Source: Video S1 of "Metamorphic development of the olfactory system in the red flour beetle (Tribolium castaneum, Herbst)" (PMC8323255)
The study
The authors follow the olfactory system of Tribolium castaneum from larva to adult, using reporter lines, immunostaining, labelling of newborn cells and RNA interference, to ask when its parts form and where the neurons come from.

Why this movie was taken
It follows olfactory sensory neurons (OSNs) in an otherwise untreated living pupa of the partial Orco-Gal4 x UAS-DsRed line, which labels only part of the OSNs. The view is the whole head; a companion movie shows a single antenna. DsRed fluorescence is shown in orange. It is a fluorescence stereomicroscope recording, not a confocal stack, made at about 30°C. It covers roughly the first 30 h of metamorphosis, about P0% to P20% (percent of pupal development). A title card opens the movie; elapsed minutes and stage are printed in the frames, ending at ~1725 min, ~P20. Labels mark the compound eyes and salivary glands; the two outlined, unlabelled appendages are presumably the antennae. Frame interval and scale are not given.

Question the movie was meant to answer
Where is the OSN reporter signal in the head and antennae during early metamorphosis, and does its distribution or amount change over time?

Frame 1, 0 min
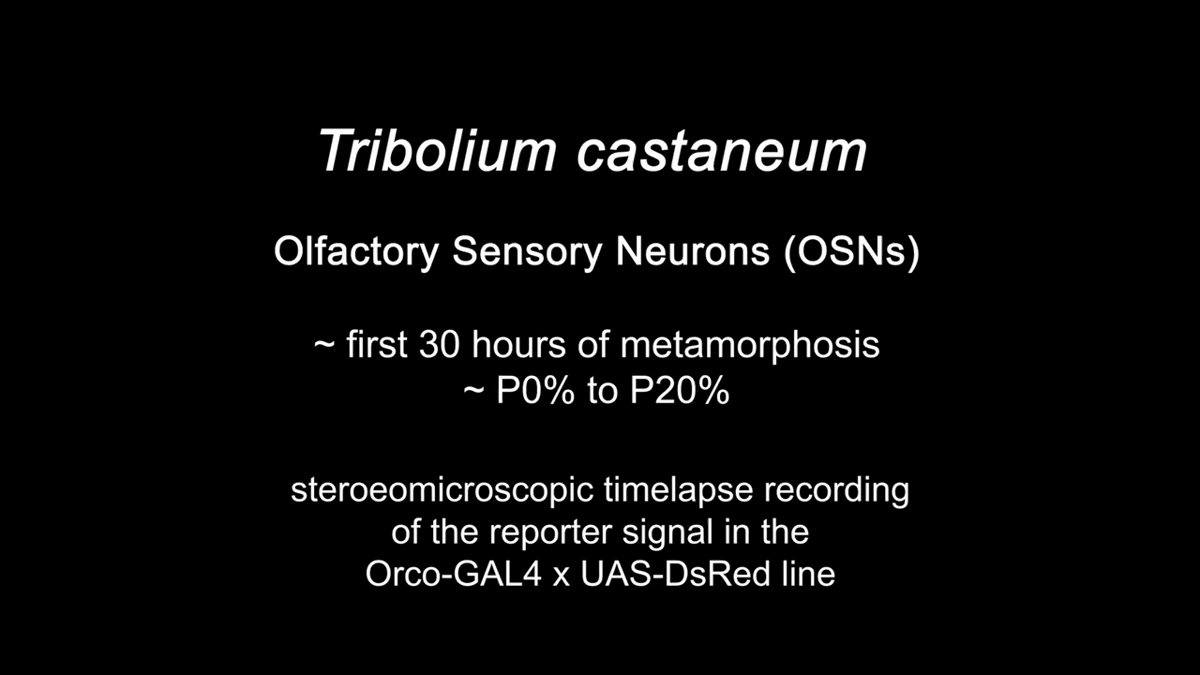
The system is the olfactory periphery of a red flour beetle pupa as a small larval antenna gives way to the adult one. In the adult, olfactory sensory neurons (OSNs) sit mainly in sensilla on the three club segments at the antennal tip. Each OSN extends a dendrite into its sensillum and sends an axon down the antennal nerve to the antennal lobe in the brain. Most insect OSNs pair a tuned odorant receptor with the co-receptor Orco, forming an odour-gated cation channel.

Here Orco regulatory sequence drives Gal4, which switches on UAS-DsRed, so DsRed reports Orco-driver activity in a subset of OSNs (about half of the adult antennal ones, PMC5067906) rather than neuron birth or odour response. The UAS-DsRed line published with this driver carries DsRed-Express (PMC5067906), a fast-maturing variant, so new signal probably lags the driver by only an hour or a few, while old signal can outlast it. Fluorescence in the eyes or salivary glands would need another explanation, such as a transgenesis marker or driver activity outside OSNs.

The recording asks whether larval OSN signal persists, disappears or is replaced as the adult antenna forms. This opening frame is only a title card, placing the start near P0%; it shows no tissue, so the initial state of the OSNs cannot yet be judged.

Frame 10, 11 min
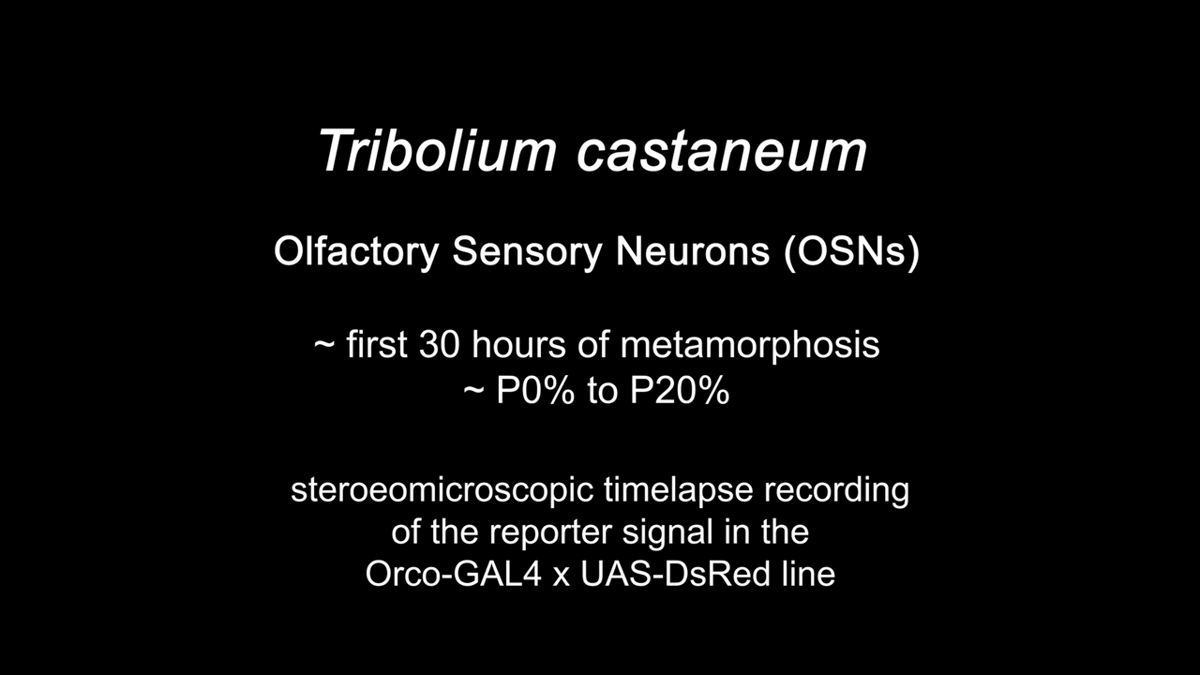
The pupa's olfactory sensory neurons are still unobserved: the title card remains, so this interval says nothing about whether DsRed is present, fading or rising in the antennae. The 11 minutes assigned to it come from frame counting and need not be developmental time, since no tissue or printed clock is shown yet. Even if they were real, they would amount to well under 1% of pupal development at the stated pace of about 20% in 30 h, too short even for a fast-maturing DsRed to reveal much new Orco-driver activity. The first view of the head will therefore have to serve as the baseline, and any signal in the antennae there could include DsRed made earlier, in the larva or prepupa.

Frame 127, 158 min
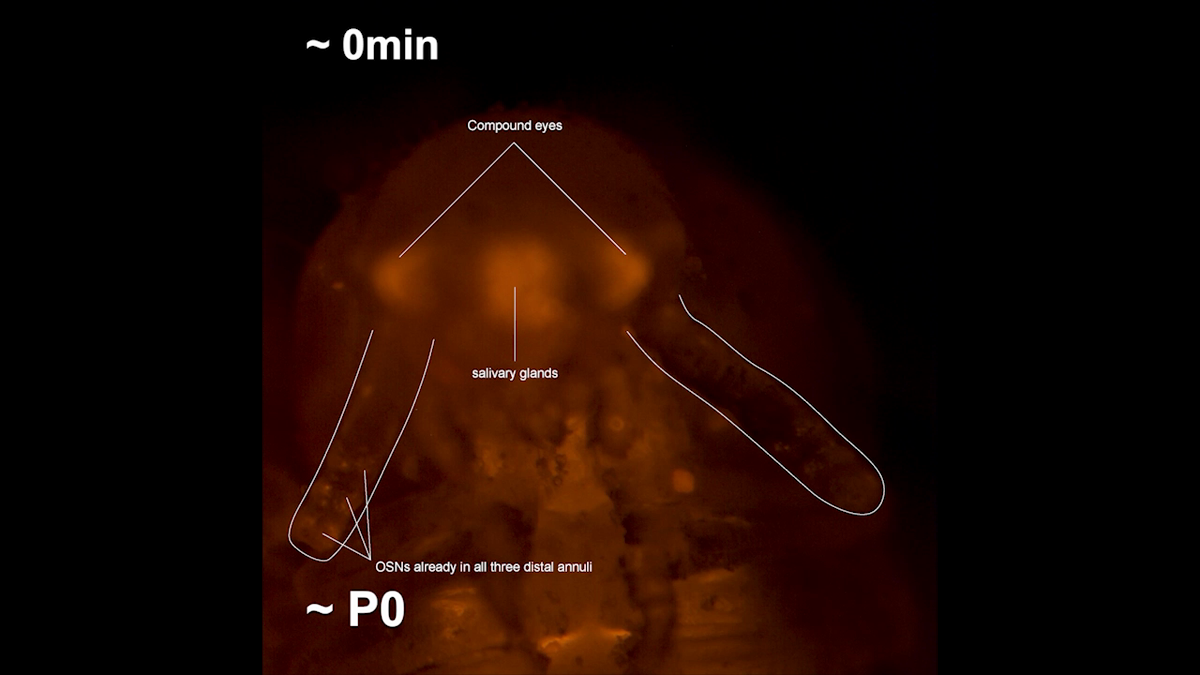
At pupation the adult-form antenna already carries Orco-driver-positive neurons. The printed clock reads ~0 min, P0, so the title cards took up no developmental time and this is the true baseline. Small DsRed spots cluster in the last part of one antenna, marked by the authors as OSNs in all three distal annuli, the future club. The other antenna shows only a few faint spots near its tip, probably because it lies in a different focal plane.

Even a fast-maturing DsRed needs time to be made and become fluorescent, so the driver must have switched on before pupation, though perhaps only hours before. These cells could be newly formed adult OSNs or larval neurons carried into the pupal antenna; the single view cannot tell. Being present does not mean they can smell: their dendrites and sensilla may still be immature.

The broad, blurred glow of the compound eyes and salivary glands is brighter than the OSNs but comes from other tissue. The published UAS-DsRed construct carries a 3XP3-eYFP eye marker (PMC5067906), which could leak into the eye signal; non-OSN expression or autofluorescence could explain the glands.

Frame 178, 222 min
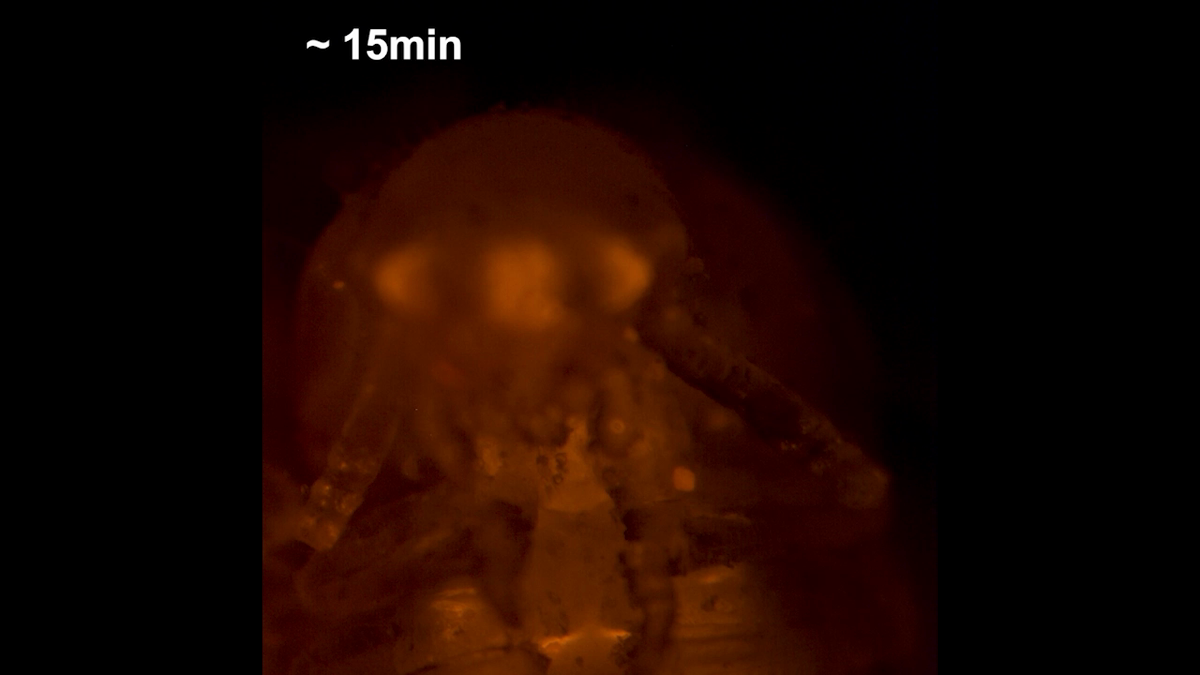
The DsRed-positive neurons stay where they were at pupation, grouped in the distal annuli of the antenna. With the authors' outline gone, the better-focused antenna shows a stepped contour near its tip, and the spots fall into successive clusters along it. This fits separate OSN groups within the future club segments, although single cells cannot be counted in this view.

The printed clock has advanced only ~15 min, about 0.2% of pupal development, so this is still essentially the P0 baseline. The spots stand out slightly more, but the eye and gland glow also looks a little stronger. A small change in focus, antennal position or overall brightness is therefore likelier than new Orco-driver activity, since DsRed could hardly be made and mature this quickly. The other antenna still shows only a few weak spots near its tip, so the difference between the two sides probably remains one of viewing angle or focus.

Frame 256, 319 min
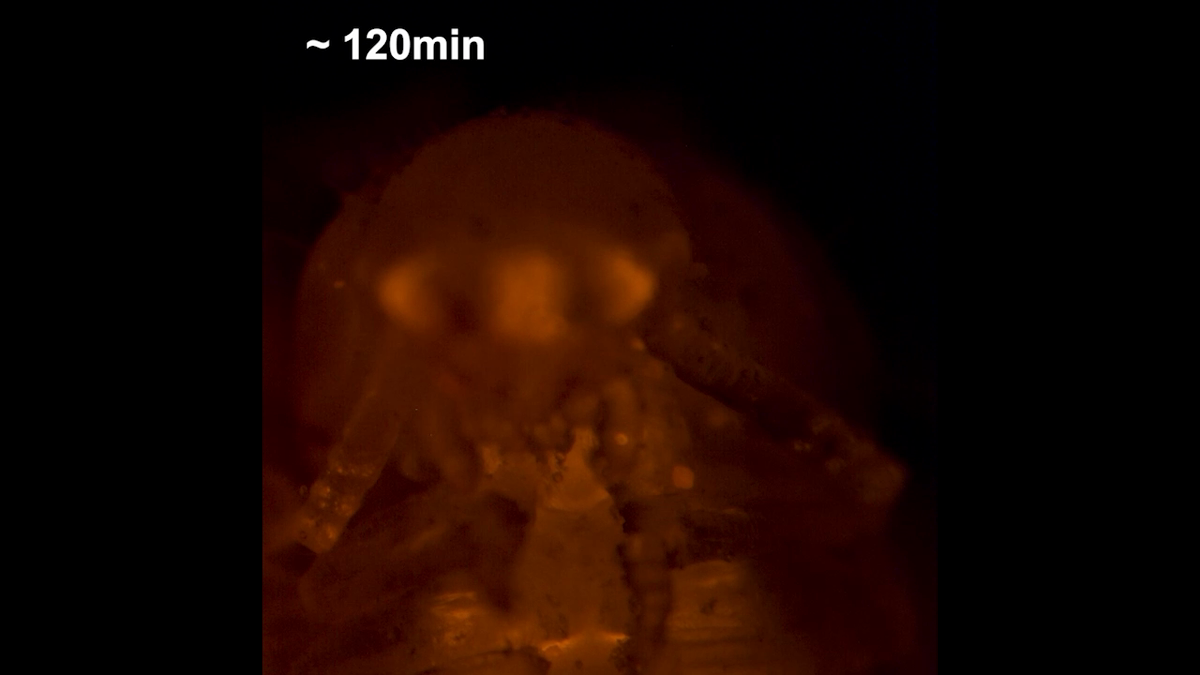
The DsRed-positive neurons hold their place through the first two hours of pupal life. In the better-focused antenna, spots remain grouped in the future club annuli, with no new group along the shaft and no clear loss. The row nearest the shaft looks crisper, but a focus change could explain that. By the printed clock only about 1.3% of pupal development has passed, so stable signal is expected from long-lived DsRed and does not show that the driver is still active.

The head itself shifts slightly. The eye and gland glow settles toward the mouthparts while the opposite antenna's tip moves outward, and a dark gap gradually deepens beside one lateral glow, resembling the gap already present on the other side. Probably haemolymph and soft tissue are redistributing beneath the fresh pupal cuticle, though a small tilt of the animal could do the same. The glow also dims slightly without matching OSN loss, so whole-head brightness is a poor measure of OSN reporter amount.

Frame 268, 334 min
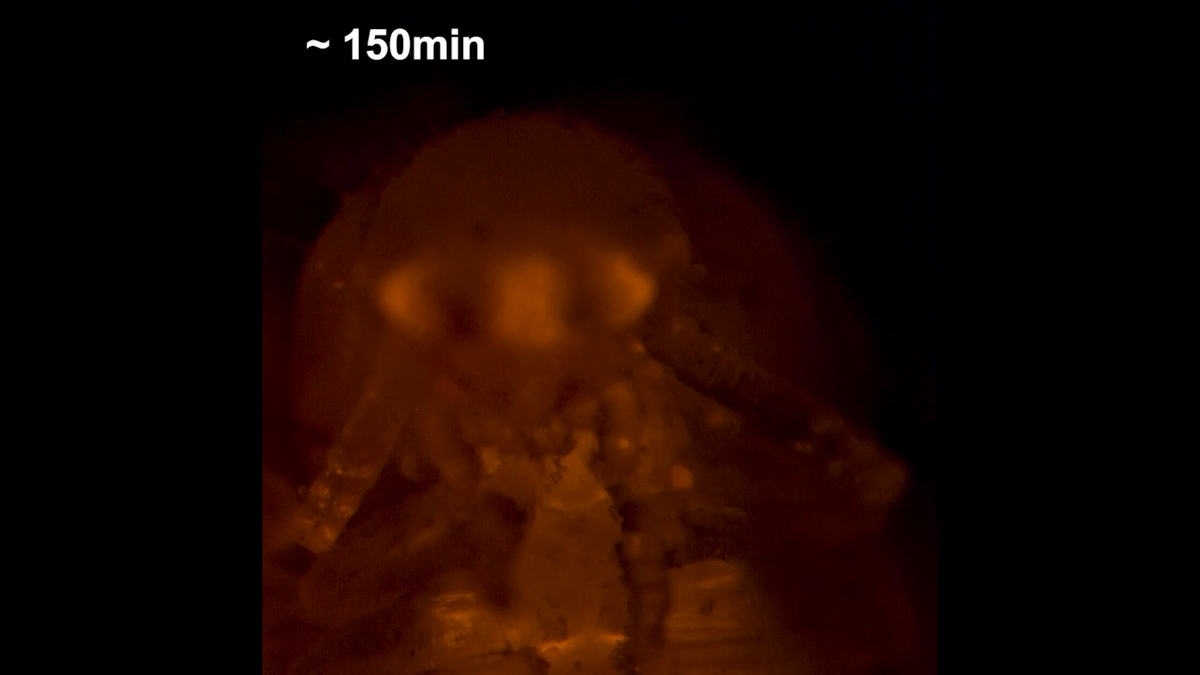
The OSN pattern does not visibly change between about 120 and 150 min after pupation. DsRed-positive spots stay grouped in the future club annuli of both antennae, and none appear along the shaft. Half an hour is only about 0.3% of pupal development, too short to expect much new reporter or any loss of long-lived DsRed.

The mouthparts shift very slightly away from the eyes, and the gaps between the palps look a little darker by the end. The soft appendages may be settling under the new cuticle, but a small tilt or change of focus would look the same. A small round bright spot on one palp moves with it, so it belongs to that appendage, whereas a larger bright patch beside it hardly moves. The small spot could be a palp chemosensory organ, since this driver labels a minority of the Orco-positive neurons in Tribolium palps (PMC5067906), but autofluorescent cuticle is equally possible. The whole field brightens briefly at about 135 min and returns to its earlier level by 150 min, so this flicker says nothing about OSN reporter.

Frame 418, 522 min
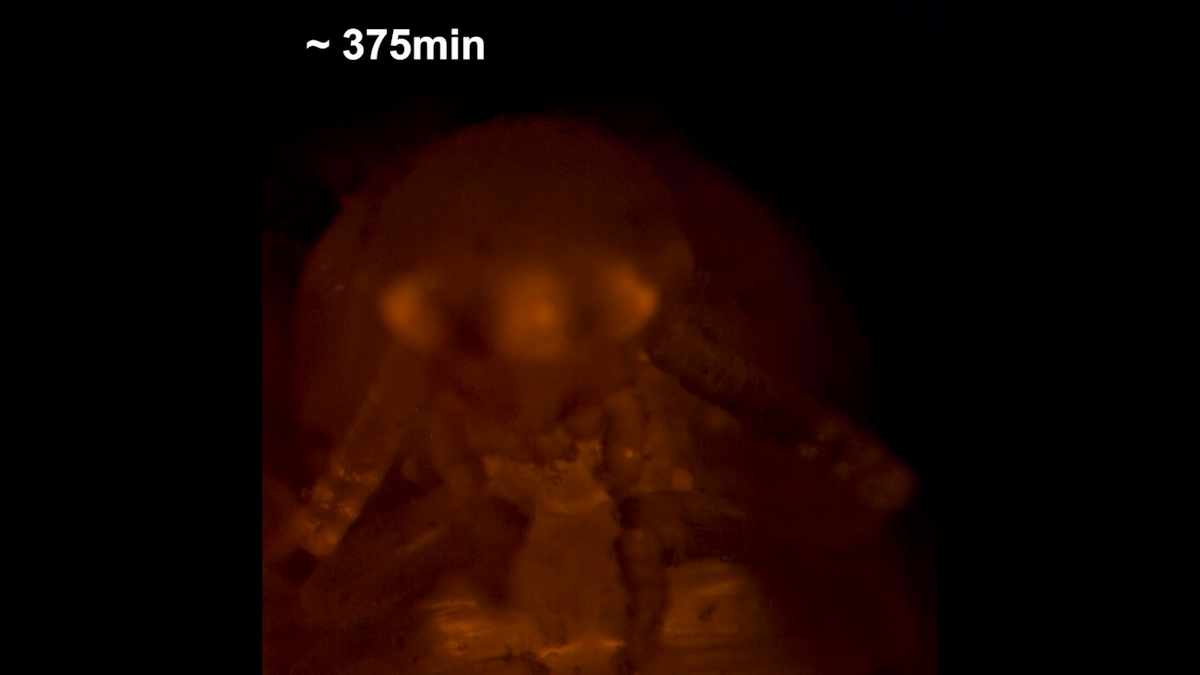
The OSNs keep the same pattern to about 375 min after pupation, roughly P4. DsRed-positive spots stay grouped in the distal annuli of both antennae, with no new group along the shaft and no group lost. Nearly four hours should be ample for strong new driver activity to show with a fast-maturing DsRed, so a large wave of newly labelled OSNs is unlikely so far. Weak recruitment could still be missed: in the companion view of a single antenna, a few faint extra spots appear by about 345 min. Long-lived DsRed could also hide a shutdown.

The eyes, gland region and unlabelled body surface dim gradually together, which suggests bleaching, less illumination or falling autofluorescence rather than reporter loss in OSNs. The eye and gland glow and the mouthparts also drift slowly toward the thorax, continuing the earlier movement; settling soft tissue or a slight tilt could explain it. The small palp spot persists and moves with its palp, but its identity remains open.

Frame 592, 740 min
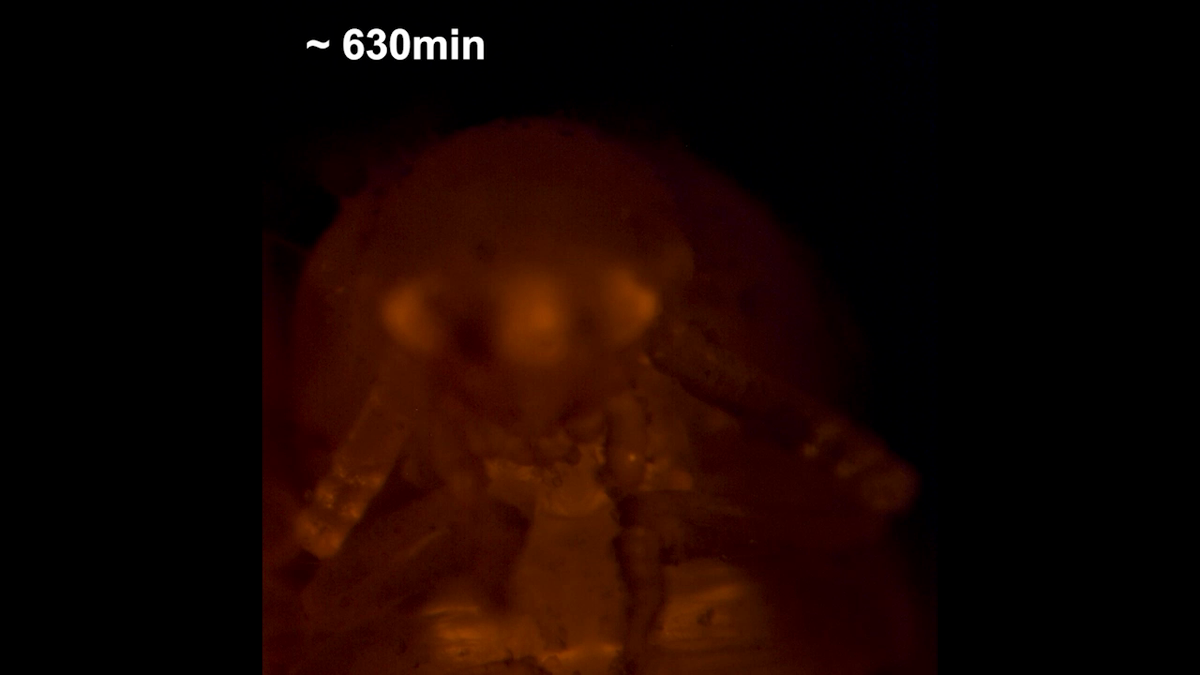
The distal OSN groups persist to about 630 min after pupation, roughly P7, while the glow around them keeps fading. In the better-focused antenna, DsRed-positive spots still lie in successive bands across the future club annuli. They stand out slightly more against the shaft, and the weaker clusters in the other antenna also remain. The eyes, gland region and body surface dim gradually, so the clearer OSNs may reflect falling background as much as added reporter. More than ten hours in, a strong wave of driver activation just after pupation should be plainly visible, so none has occurred in this animal. A slow start to recruitment may be hidden here: the companion view of one antenna shows more faint spots by about 570 min than at 120 min.

The outlines of the club annuli look slightly more stepped, especially in the less-focused antenna. The epidermis may be reshaping or pulling away from the pupal cuticle, but a small focus change could explain this. The earlier drift of the head contents toward the thorax has slowed to roughly a third of its former pace but has not stopped.

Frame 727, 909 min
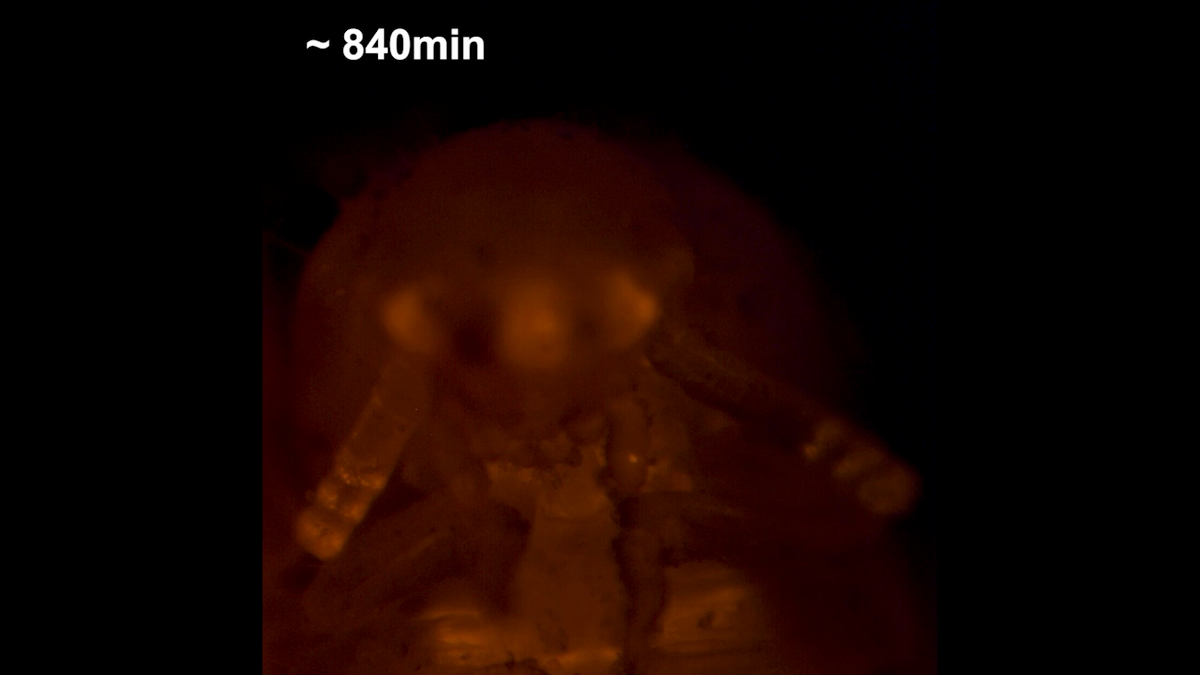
The club of both antennae now seems to be gaining signal and segmental shape as the pupa reaches about 840 min, roughly P10. In the better-focused antenna, the DsRed-positive OSNs stay in the same three annuli, but the tissue around the spots glows more evenly and the annuli bulge as separate rounded blocks. The weaker bands of the other antenna strengthen gradually too, while the eyes, gland region and body surface dim slightly. Opposite trends within one head argue against brighter illumination, and a change in both antennae makes a focus shift alone less likely.

Probably DsRed is accumulating in existing OSNs, more cells have switched on the driver and blur together here, or both; in the companion view of one antenna, spots become more numerous over the same hours. However, the unspotted shaft also stands out a little more, so denser tissue or autofluorescence may contribute. The deeper constrictions suggest that the epidermis is shaping adult club segments inside the pupal cuticle. The signal's location along the antenna has not changed.

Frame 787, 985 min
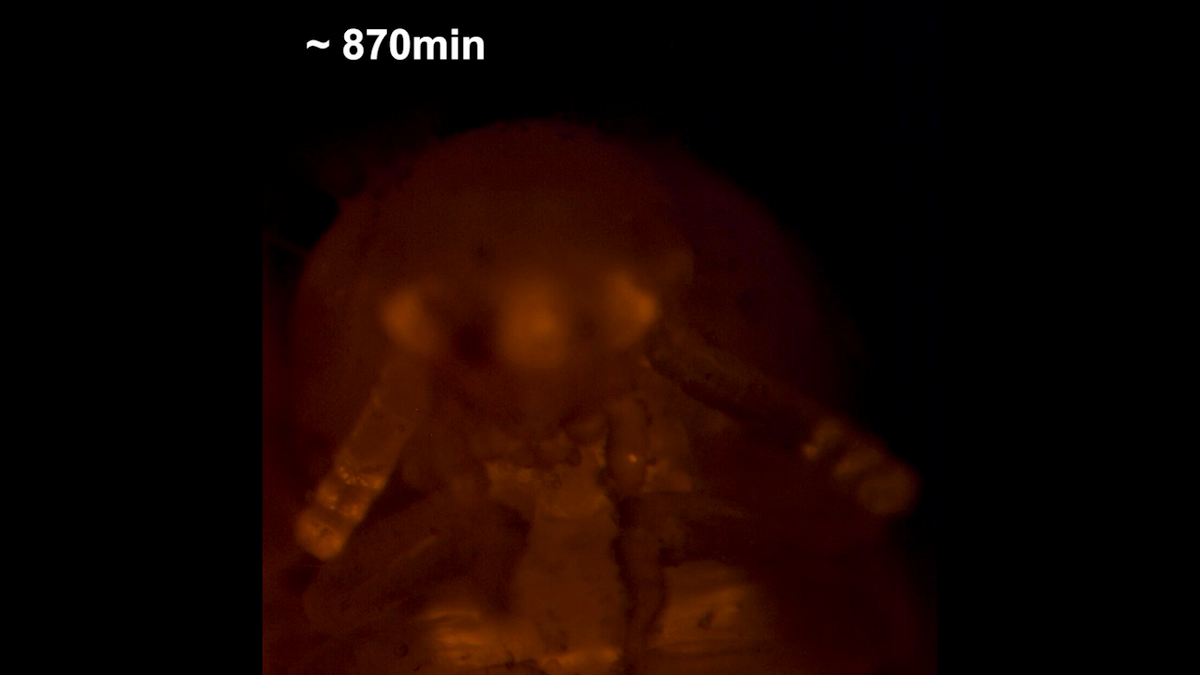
The labelled OSN population in the club is still growing at about P10, according to the authors, who mark a rising OSN number in all three distal annuli at 855 min. This favours recruitment of more driver-positive cells over brighter DsRed in existing ones, the two options I left open. Within these 30 minutes, though, no new cell can be picked out: the spots keep their three bands, the opposite club's bands hold, and the shaft gains no group, so the rise belongs to the preceding hours.

Newly visible neurons were probably born earlier. In other insects, OSNs arise from sensory organ precursors in the antennal epidermis and express Orco only as they differentiate, and DsRed synthesis and maturation add a shorter delay. The count here is therefore a late, partial readout of neurogenesis.

The grooves between annuli look slightly crisper in the better-focused antenna, consistent with continued club shaping, but the difference is small enough to be focus.

